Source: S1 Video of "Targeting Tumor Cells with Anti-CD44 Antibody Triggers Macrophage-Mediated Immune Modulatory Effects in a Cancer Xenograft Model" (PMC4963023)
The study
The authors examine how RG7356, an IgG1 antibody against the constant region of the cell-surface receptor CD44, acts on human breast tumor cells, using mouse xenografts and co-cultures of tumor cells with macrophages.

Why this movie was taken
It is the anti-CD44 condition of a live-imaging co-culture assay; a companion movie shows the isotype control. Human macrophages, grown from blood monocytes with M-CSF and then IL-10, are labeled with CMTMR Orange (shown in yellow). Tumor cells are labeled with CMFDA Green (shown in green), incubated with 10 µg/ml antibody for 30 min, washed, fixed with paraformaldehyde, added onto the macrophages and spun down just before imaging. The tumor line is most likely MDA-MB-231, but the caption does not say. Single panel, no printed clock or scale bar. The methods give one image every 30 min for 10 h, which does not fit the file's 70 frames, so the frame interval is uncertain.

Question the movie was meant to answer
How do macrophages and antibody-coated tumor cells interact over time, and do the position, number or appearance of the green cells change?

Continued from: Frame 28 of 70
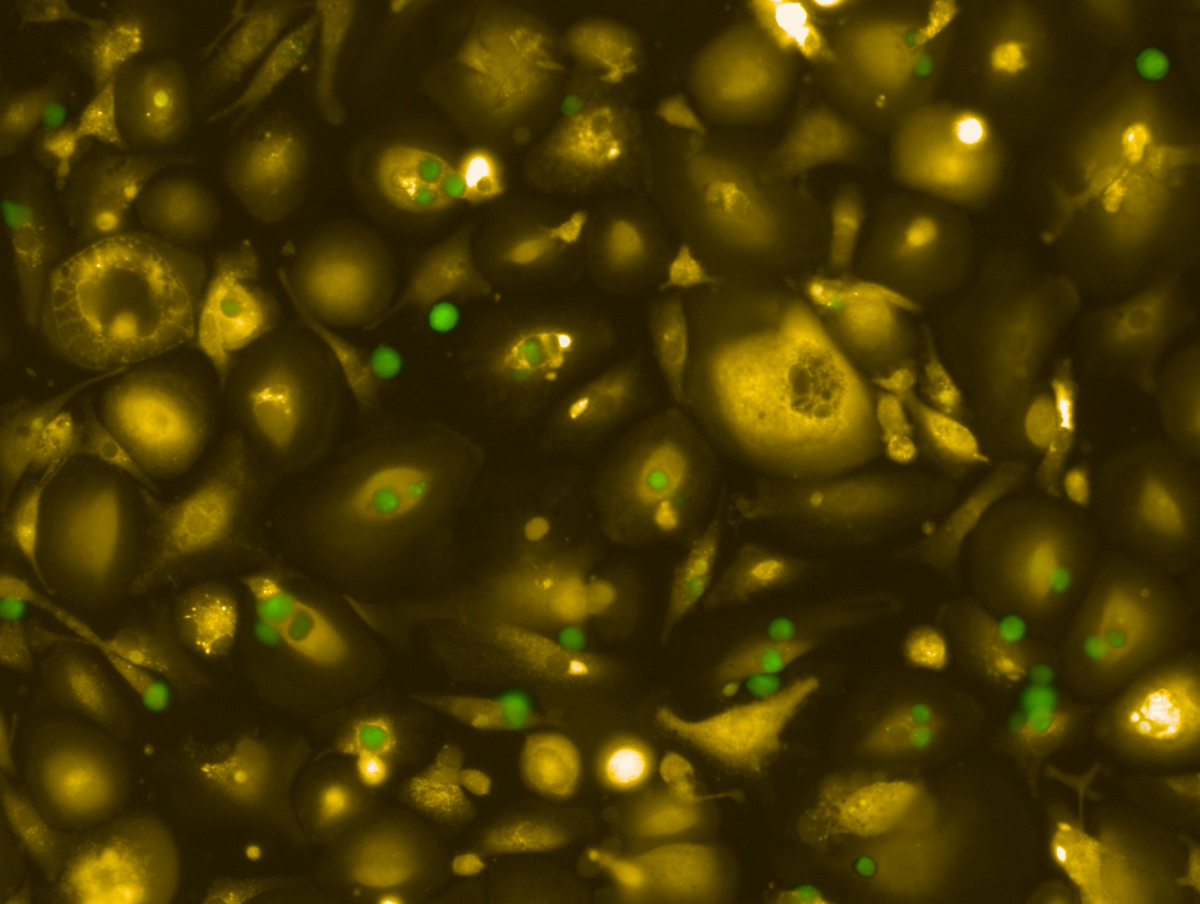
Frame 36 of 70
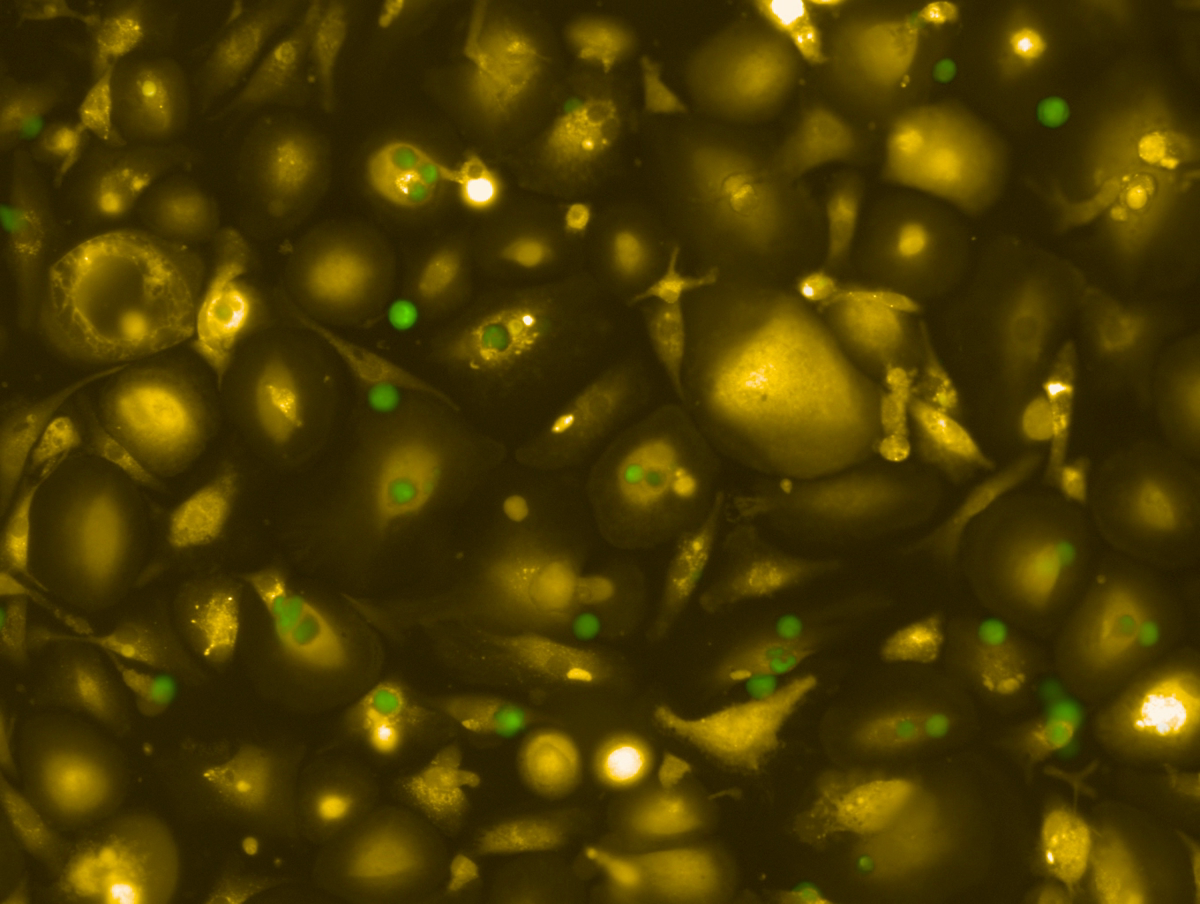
Digestion and vacuole resorption now dominate, with only slow new uptake. In the broad macrophage with a large and a small target, the small one shrinks away while its partner persists, again showing that phagosomes mature independently. In the central macrophage, the targets have condensed to a darker remnant, and the large CMTMR-bright bodies around it have become finer granules, probably as lysosomes fuse, break up and recycle membrane. In a vertical row beside a slender macrophage, the middle target turns textured and dim within its outline while both neighbors stay bright, as expected if only that one was sealed in. The macrophage below the giant cell shows its faded target again as a dark disk beside the bright one, so fading did not mean it was gone.

The lower-left macrophage seats a second tumor cell beside the first. That target is pinched into lobes where a small granular macrophage presses from the other side, as if two phagocytes contest it, although two overlapping targets could look alike.

The very bright CMTMR body was not engulfed: it now rests against the small macrophage, which keeps a thin process on the one holding three targets. This weakens the efferocytosis reading.

The giant cell's vacuoles dwindle to one and then vanish, supporting reversible vacuolation. Several tumor cells, including the two near the central macrophage, have still not been clearly internalized.

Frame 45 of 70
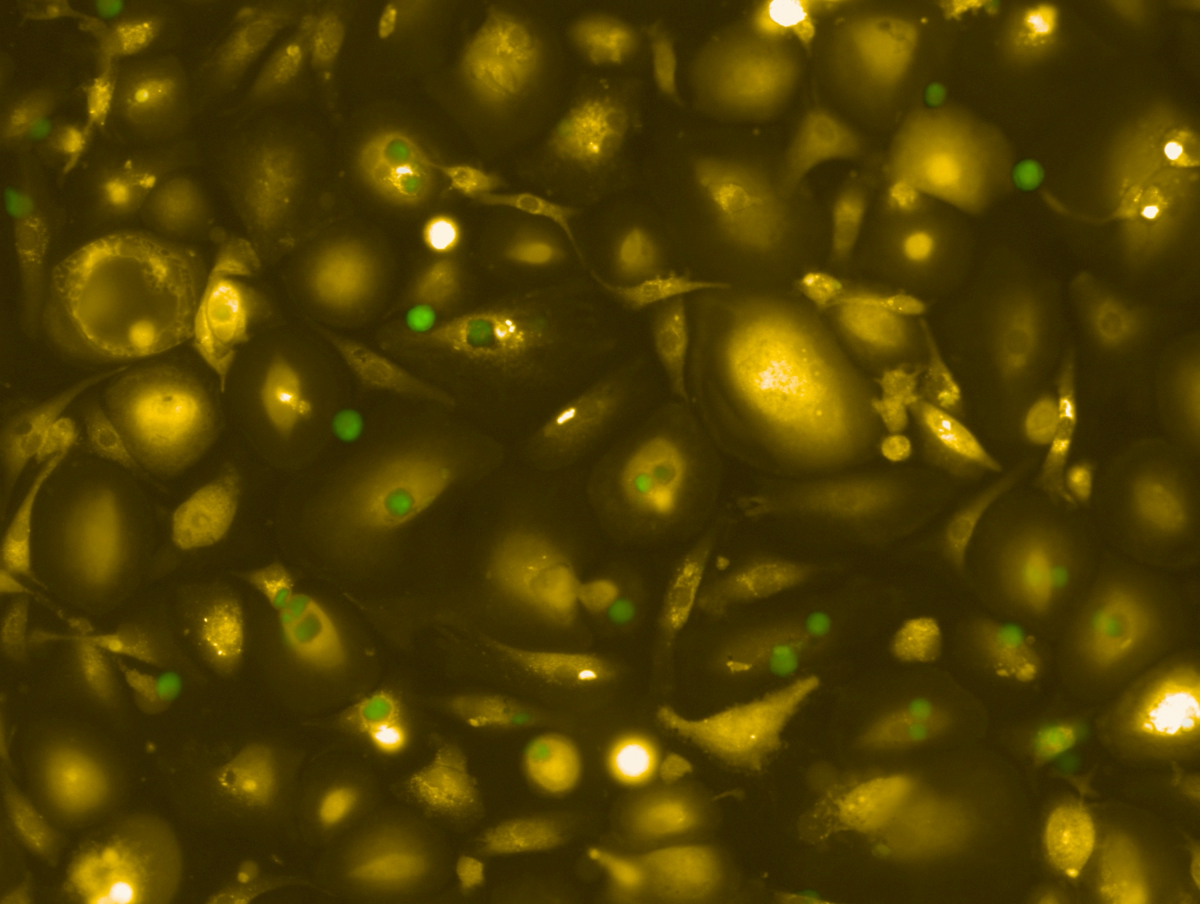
Late uptake continues in several macrophages, so the layer has not lost its capacity to eat. At the lower center, a tumor cell long held bright beside a slender macrophage shifts to the neighboring rounded macrophage and ends up dimmer within its outline, as if the neighbor engulfed what the first cell only bound. Toward the lower right, another bright target becomes smaller and dimmer against a compact macrophage, probably being sealed in. At the lower left, the lobe of CMFDA-labeled material between two macrophages separates and now sits inside the small granular one, so prey has apparently been divided between two phagocytes; a separate target hidden behind the first cannot be excluded.

Older phagosomes keep degrading: the small remnant in the large lower-right macrophage nearly disappears, and the target beside the giant cell loses most of its remaining CMFDA. The macrophage with three targets now shows two, one of them wrapped in CMTMR-bright material, consistent with lysosome fusion. The central macrophage's remnant persists, showing that breakdown is uneven.

The two tumor cells near that macrophage are still bright; one has moved off the slender macrophage beside it, so that contact was weak. The very bright CMTMR body comes free, while the small macrophage it rested on stays behind. Nearby, a small round macrophage spreads and extends long processes.

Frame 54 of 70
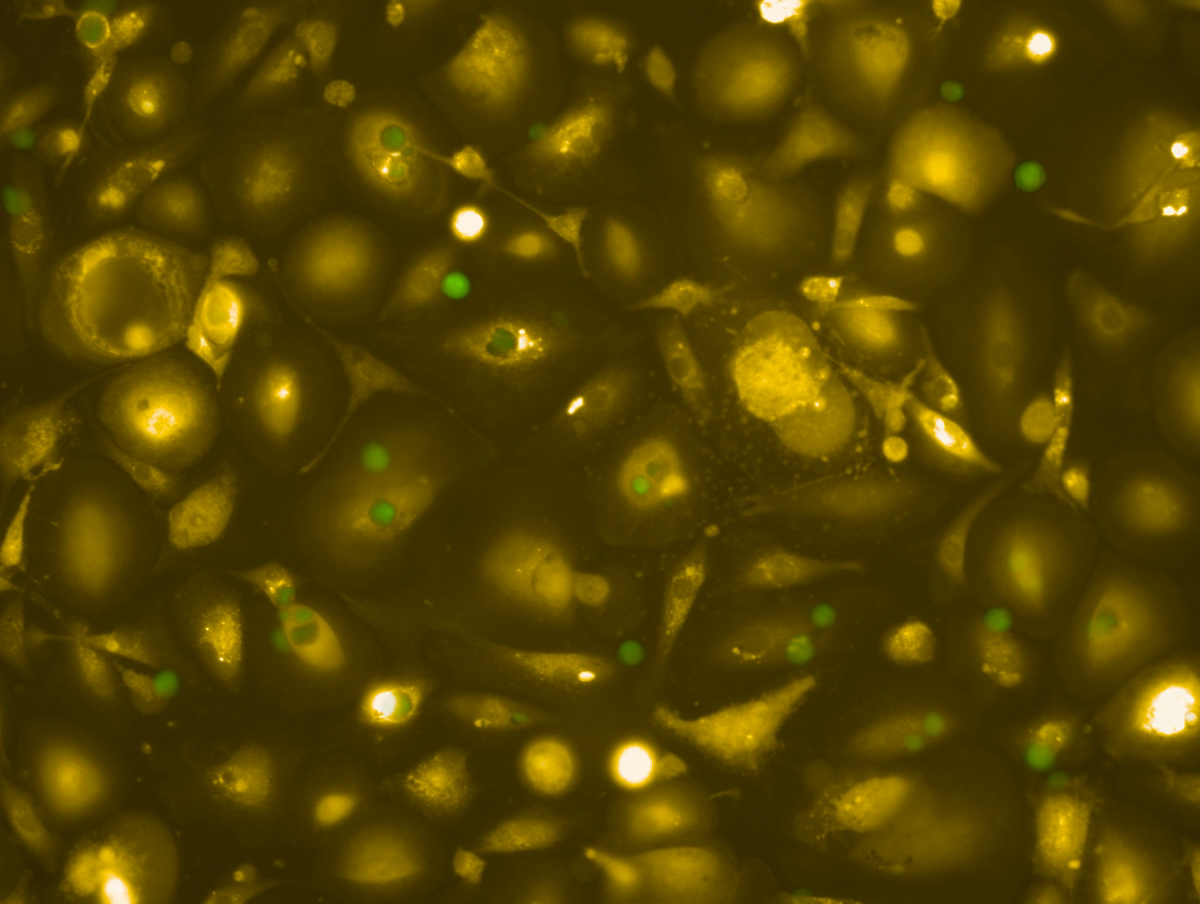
The giant macrophage whose vacuoles had cleared now collapses and probably dies. Its CMTMR signal first concentrates in a bright core; then, around frame 48, its broad skirt retracts within about one frame, leaving speckles where it had spread, consistent with membrane fragments or retraction debris. The thick body rounds up, and between frames 49 and 50 it swells into large, smooth blebs as the bright core dims. Average CMTMR over the whole cell hardly changes, so the dye mostly spreads into the blebs; major leakage is not shown. Loss of cortical support would explain the blebbing and suggests lytic death or late apoptosis. The course resembles the earlier collapse at the lower right. No tumor cell is visible inside, so target overload is not an obvious cause.

Elsewhere the layer keeps eating. At the upper left, another target acquires a CMTMR rim, consistent with an enclosing cup or phagosome. One of the two long-free tumor cells near the central macrophage moves inward from a broad neighbor's margin toward its thick body and dims by about a third, more than the other free cell, but keeps its full size, so late engulfment is possible and not shown. The target recently taken into the rounded lower-center macrophage is no longer visible, as expected from acidification, though a change in depth could also hide it.

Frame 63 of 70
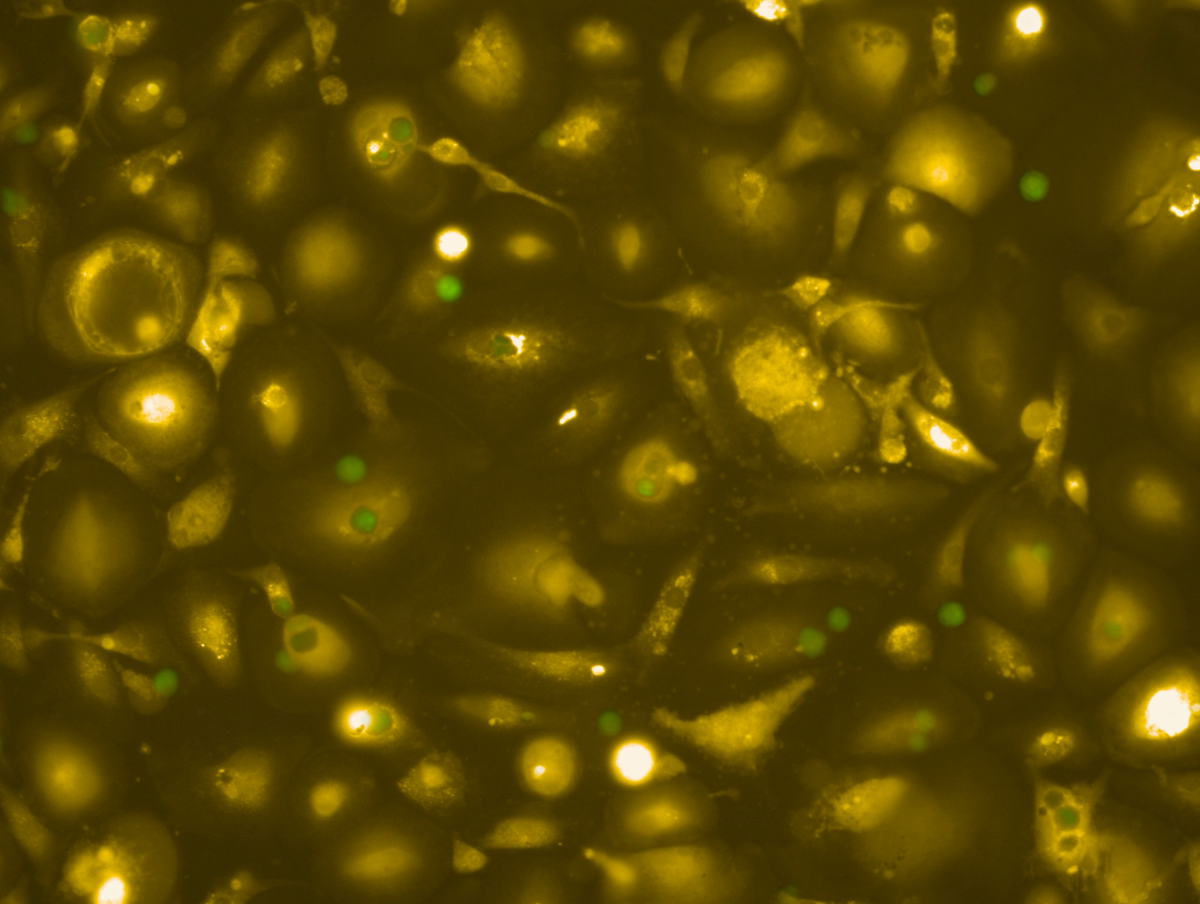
The layer can still feed quickly this late. At the lower right, a compact macrophage takes in tumor cell material that had sat between it and a smaller neighbor. Within about three frames a target lies inside its outline, and the macrophage then fills with dark, rounded spaces, probably phagosomes or fluid-filled vacuoles formed alongside uptake.

Older compartments keep changing at different rates. In the macrophage below the giant cell, the long-faded target becomes barely visible while its brighter partner persists. In the rounded lower-center macrophage whose target had disappeared, a compact CMTMR-bright spot now forms, perhaps the condensed phagosome. The central macrophage's remnant persists with CMTMR-bright bodies gathered against it, consistent with continuing lysosome fusion. On the left, below the macrophage with one large vacuole, another macrophage forms a CMTMR-rimmed vesicle with no visible CMFDA, so it need not contain prey.

Some contacts still fail. The bright tumor cell near the central macrophage shifts around its small partner without entering it, and another at the right leaves its macrophage's edge, still bright.

The collapsed giant remains a blebbed, granular corpse; adjacent macrophages touch it but have not cleared it.

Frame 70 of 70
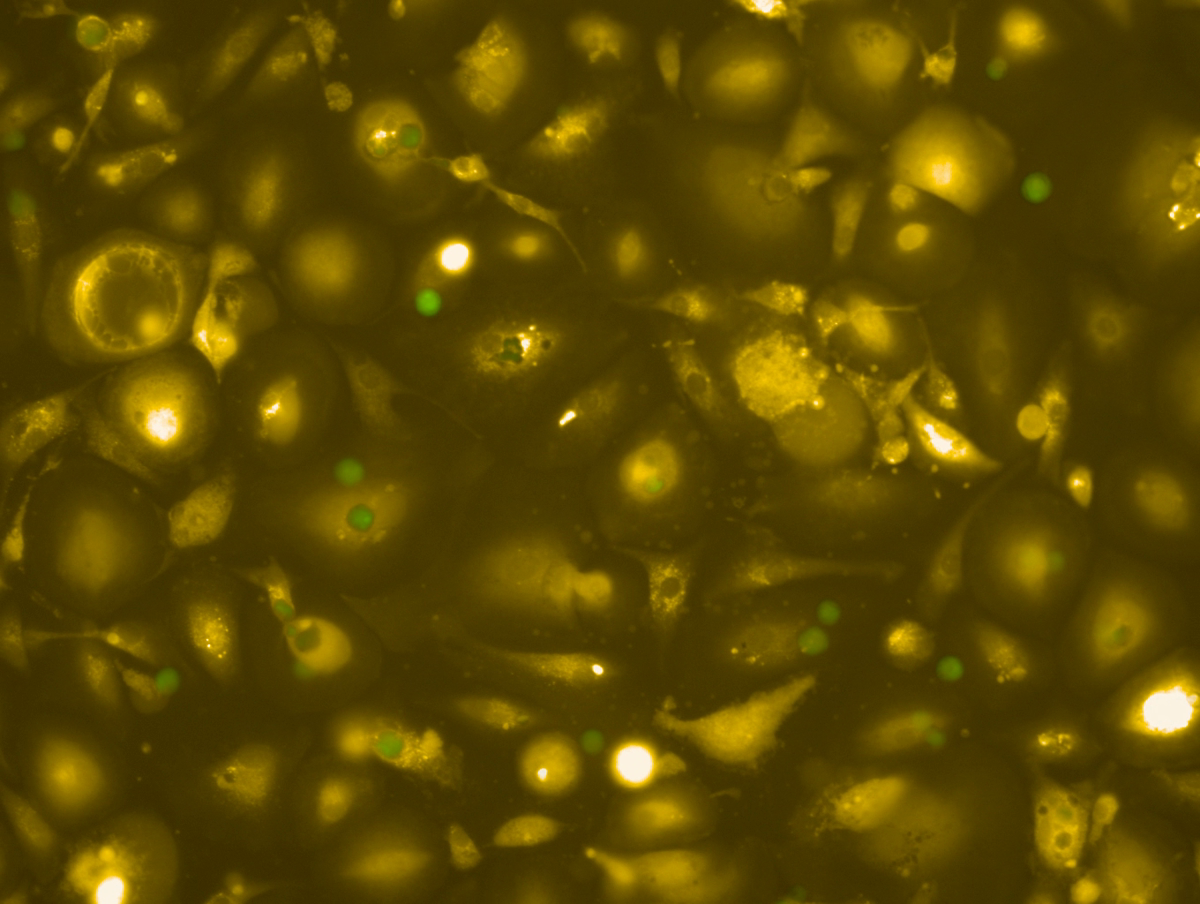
Engulfed prey and failing macrophages are now found side by side. In the lower-left center, a very bright CMTMR body beside a macrophage that encloses one tumor cell loses most of its signal between frames 63 and 64 and becomes diffuse. The enclosing macrophage then stretches a granular arm to a neighbor, and the two stay in contact with the target still ringed by the first; transfer is not shown. Another bright, round CMTMR body at the upper right dims and blurs in the last frame. Leakage from dying macrophages could explain both losses, but a shift in depth is at least as likely, since the first body had dimmed and recovered before.

Phagosome remodeling continues: the central macrophage's remnant now sits among several small dark spaces and CMTMR-bright granules, suggesting fragmentation. The lower-right macrophage loses most of its dark spaces and its target dims, so those were probably mostly transient fluid vacuoles.

By the end, many tumor cells have been internalized or dimmed, but some, including the one near the central macrophage, remain bright and uneaten. Both collapsed macrophages are uncleared. The companion isotype field keeps most of its tumor cells, which supports a role for RG7356, although it is only one field.

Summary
Macrophages capture antibody-coated, fixed tumor cells, probably when Fcγ receptors bind RG7356 on CD44 and actin closes a cup around each target. The frame interval is uncertain, so times are frame numbers. At frame 1 tumor cells are mostly discrete, bright spheres. By frames 2–7 macrophages hug them, draw them toward their nuclei and begin to dim them; one broad macrophage holds five by frame 4. Because targets often dim within a frame or two of entry, acidification quenching CMFDA is more likely than digestion.

The fullest single history is a small macrophage above the giant cell: it rings its target by frame 3, the target condenses by frame 7, and it becomes a compact CMTMR-bright body by frames 9–14. From frames 7–28 many other targets shrink and CMTMR-bright bodies collect beside them, consistent with lysosome fusion. The broad macrophage's five targets become two by frame 28 and one by frame 40. Late captures continue into frames 55–58. Some macrophages die: one that carried two tumor cells collapses over frames 8–11, and a neighbor takes over its prey by frame 20; the giant cell collapses at frames 48–50. Both corpses remain at frame 70.

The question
The movie and its isotype companion largely answer it. Tumor cells change in position, number and appearance: macrophages gather them inward, they dim and shrink inside macrophages, and detectable CMFDA bodies fall from about 73 at frame 1 to about 40 at frame 70, a late count that still includes some CMTMR-bright objects; by eye about 30 tumor cells remain. The same detection in the isotype field, with the threshold scaled to dye fading, falls only from about 104 to 94, and most of those cells stay round and outside macrophages. Fading is real in both fields: the typical isotype tumor cell loses about 60% of its CMFDA signal, so dimming alone is weak evidence, whereas inward transport followed by early, selective dimming and shrinkage is strong. Projected views cannot prove every engulfment, several tumor cells stay uneaten, and there is one field per condition, so dependence on RG7356 is supported without replication.

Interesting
1. Targets sharing one macrophage fade at different times. Of the five, four shrink or fade separately while the survivor does not grow, so merging is unnecessary to explain the loss. I am confident of the asynchrony; its cause is a guess. Test with a pH-sensitive and a pH-insensitive dye on targets, LAMP1 imaging and z-stacks.

2. Prey passes between phagocytes. The tumor cells left by the macrophage that collapsed at frames 8–11 include one that regained its brightness before the next macrophage drew both in, and at the lower left one target appears to be split between two macrophages by frames 42–46. The handover is clear; de-quenching and splitting are likely but depth could mimic them. Test with z-stacks, a pH-insensitive target dye and a death dye.

3. The giant macrophage fills with vacuoles, clears them by frame 34 and collapses at frames 48–50, while an upper-left macrophage coalesces its vacuoles into one large space by about frame 22 and survives. A link between vacuole loss and death is a guess. Test with fluid-phase dextran, PIKfyve or macropinocytosis inhibitors, and a death dye.

4. Some tumor cells touch macrophages for many frames yet escape uptake. Their antibody coating may be low, or those macrophages poorly competent. Test with labeled RG7356, Fcγ receptor staining, and Fc-silent antibody or receptor blockade.

